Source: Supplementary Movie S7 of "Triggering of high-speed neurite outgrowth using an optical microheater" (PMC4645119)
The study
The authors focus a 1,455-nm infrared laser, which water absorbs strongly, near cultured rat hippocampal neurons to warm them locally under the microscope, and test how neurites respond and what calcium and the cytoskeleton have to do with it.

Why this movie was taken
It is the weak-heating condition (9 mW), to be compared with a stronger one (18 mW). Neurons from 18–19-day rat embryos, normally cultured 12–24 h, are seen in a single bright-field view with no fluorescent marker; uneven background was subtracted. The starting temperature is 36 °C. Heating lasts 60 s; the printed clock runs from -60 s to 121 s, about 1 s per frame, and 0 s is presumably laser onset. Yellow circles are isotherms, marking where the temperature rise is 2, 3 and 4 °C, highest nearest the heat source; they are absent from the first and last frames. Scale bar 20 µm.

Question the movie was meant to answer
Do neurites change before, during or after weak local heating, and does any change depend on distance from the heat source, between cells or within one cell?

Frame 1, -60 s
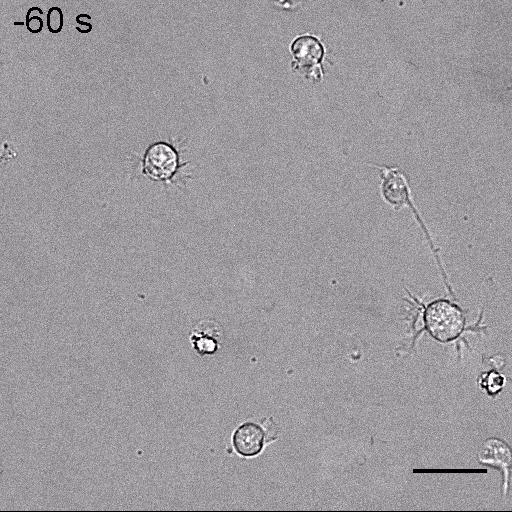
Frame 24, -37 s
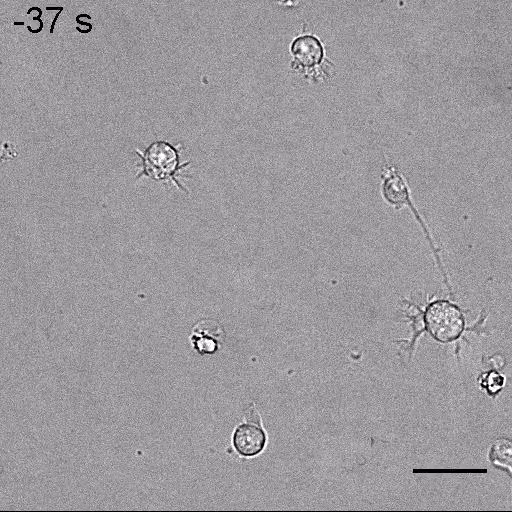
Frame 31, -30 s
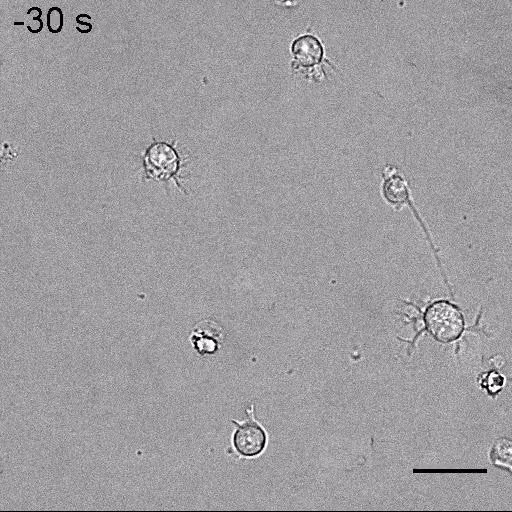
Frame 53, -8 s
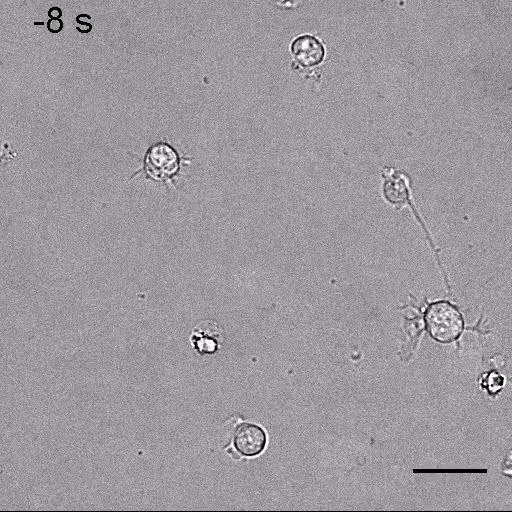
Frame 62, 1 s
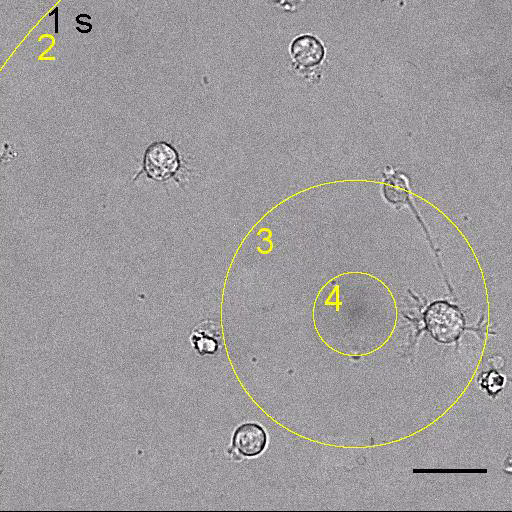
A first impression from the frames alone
A single protrusion travels around the cell in one direction for well over one circuit, regardless of heating. Seen: the dominant protrusion points upper right at about -55 s, up at -37 s, upper left by about -20 to -8 s, lower left in the first seconds of heating, down at 21-24 s, right to upper right at 43-53 s, up at 60-64 s, upper left at 79 s, left at 88-105 s and lower left at 110-121 s. Similar orientations recur after roughly 95-110 s. It changes form on the way (forked sheet, ruffle, single spike, dome), while the soma stays put and its granules barely turn. Known: actin waves can carry lateral protrusions around spreading cells. Inference: an unpolarised young neuron may run a rotating zone of cortical actin excitation before a stable neurite captures it. The heat source does not appear to set its direction, because the protrusion sweeps past it. Under two circuits were filmed in one cell.

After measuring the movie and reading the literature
Protrusion circles one round cell 1.5 times
In one of ten cells measured in two films of a neuron culture, a zone of outward-reaching membrane moved around a small round cell in the same direction for about one and a half turns in three minutes, before, during and after gentle heating, while the cell body itself stayed still.

What cannot be tested comes first. No actin label, inhibitor, cell marker, unheated control or longer film exists for this cell, and circling was seen in 1 of 10 cells measured: 1 of 5 here and 0 of 5 in S6, where only one cell is a close match and its kymograph is spoiled by the scale bar.

In that one cell the motion is real. It is small, round and has no neurite. Its rim kymograph shows a single band climbing throughout, and a path tracker that favours neither direction finds a net 540 degrees counter-clockwise in 181 s. The protrusion points up at -29 s and again at 71 s, left at -2 s and again at 108 s. The first reader's list of orientations holds.

The cell itself does not turn: granules show no cumulative rotation, and the measurement recovers an imposed 24-degree turn. The soma and a stuck bead stay in place. Flow is unlikely, since motion starts a minute before the laser and four neighbours show no such band.

Some measurements weaken the case. Shuffled and reversed blocks reach the same net turn in 13% of runs, and the tracker gives -224 degrees in a neighbour that does not circle. Net turn is therefore poor evidence. Direction within short blocks is better: 11 of 12 go the same way (p = 0.001). 'A single protrusion' is also too strong. Around 0-20 s a sheet merges with blobs already present, and near 108-111 s a fading spike gives way to others. A zone moves on while its structures are exchanged, and part of it probably lies above the focal plane.

The likeliest account is a protrusive assembly travelling sideways in the cell edge, probably driven by actin; the driver is inferred. The nearest paper opened describes F-actin assemblies that carry filopodia and lamellipodia sideways along glioma cell edges, with random changes of direction. Waves along cell edges are described as common, and neuronal waves in the passages read enter or follow neurites. What remains new is a one-way circuit round a neurite-less cell, in one example, after a limited search.

The paper does not mention it; Figure 2b shows the cell at 0 and 60 s only. Heating neither stops nor reverses the motion. Its effect on speed or direction is open: the rate rises from about 2 to 3 degrees per second and stays there after cooling, and the protrusion faced the source only with the laser off. Capture by a first neurite is speculation, as none forms.

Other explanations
(1) Chance run of successive separate protrusions: about 17%. For: handovers at 0-20 s and 108 s; 13% of nulls reach the net turn; no repeat in 9 cells. Against: within-block direction is one-way, p = 0.001-0.008. (2) A flexible spike swinging about its base: about 8%. For: single spikes at 21-24, 35-45 and 71-105 s; out-of-focus phases. Against: the base itself moves round the rim and broad sheets travel too; the known filopodial rotation is about the filopodium's own axis. (3) Bleb circus movement: about 4%. For: round cell, domes. Against: the travelling structures are thin sheets and spikes, and the one smooth dome does not travel. (4) Whole-cell rotation: below 1%; granules fixed. (5) Convection, drift or image artefact: about 1%; starts before the laser, bead and soma fixed, four neighbours show no band.

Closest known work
Nearest opened: PMC13400641 (passages): F-actin bundles and meshworks push out filopodia and lamellipodia, then move sideways along the membrane and merge with existing ones, in glioma cells; equated with neuronal actin waves. Differs: random changes of direction, spread cells, no full circuit in the passages read. Left as new: a one-way circuit of 1.5 turns round a neurite-less cell in a hippocampal neuron culture, n = 1. Others: PMC3305346 (passages): edge waves in amoebae at 10.9 um/min, and states that wave-like protrusion is common in slow and spreading cells (citing Dobereiner 2006, not read); differs in cell type and front-to-back travel. PMC5736583 (passages): right-screw rotation of growth-cone filopodia about their axis, not orbiting a soma. PMC5372798 (passages): waves travel along neurites. PMC13538037 (passages): somatic actin waves enter neurites stochastically; no circling in the passages returned. PMC5741660, PMC4805541 (abstracts only): waves along neurites. Circus movement of embryonic cells is recalled only; the search and one review gave no hit.

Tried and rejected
Net rotation as evidence by itself: rejected, 13% of nulls reach it and the tracker gives -224 deg in a non-circling cell; block direction used instead. Steering by heat: the source lies at about 50 deg, 163 px (44 um) away; the protrusion was within 20 deg of it at -60 to -36 s and 62-68 s, only with the laser off, and slowed as it approached at 45-60 s, so the first reader's claim that it 'sweeps past' the heat source is not a test: neither attraction nor indifference is shown. Rate change with heating: not separable from a drift in rate. A moving ruffle over the S6 lower-right cell did not become a circuit. Weak counter-clockwise excess in S6 top-right (9 of 12 blocks, mean log ratio 0.08 against about 0.57 here) has no travelling circuit in its kymograph.

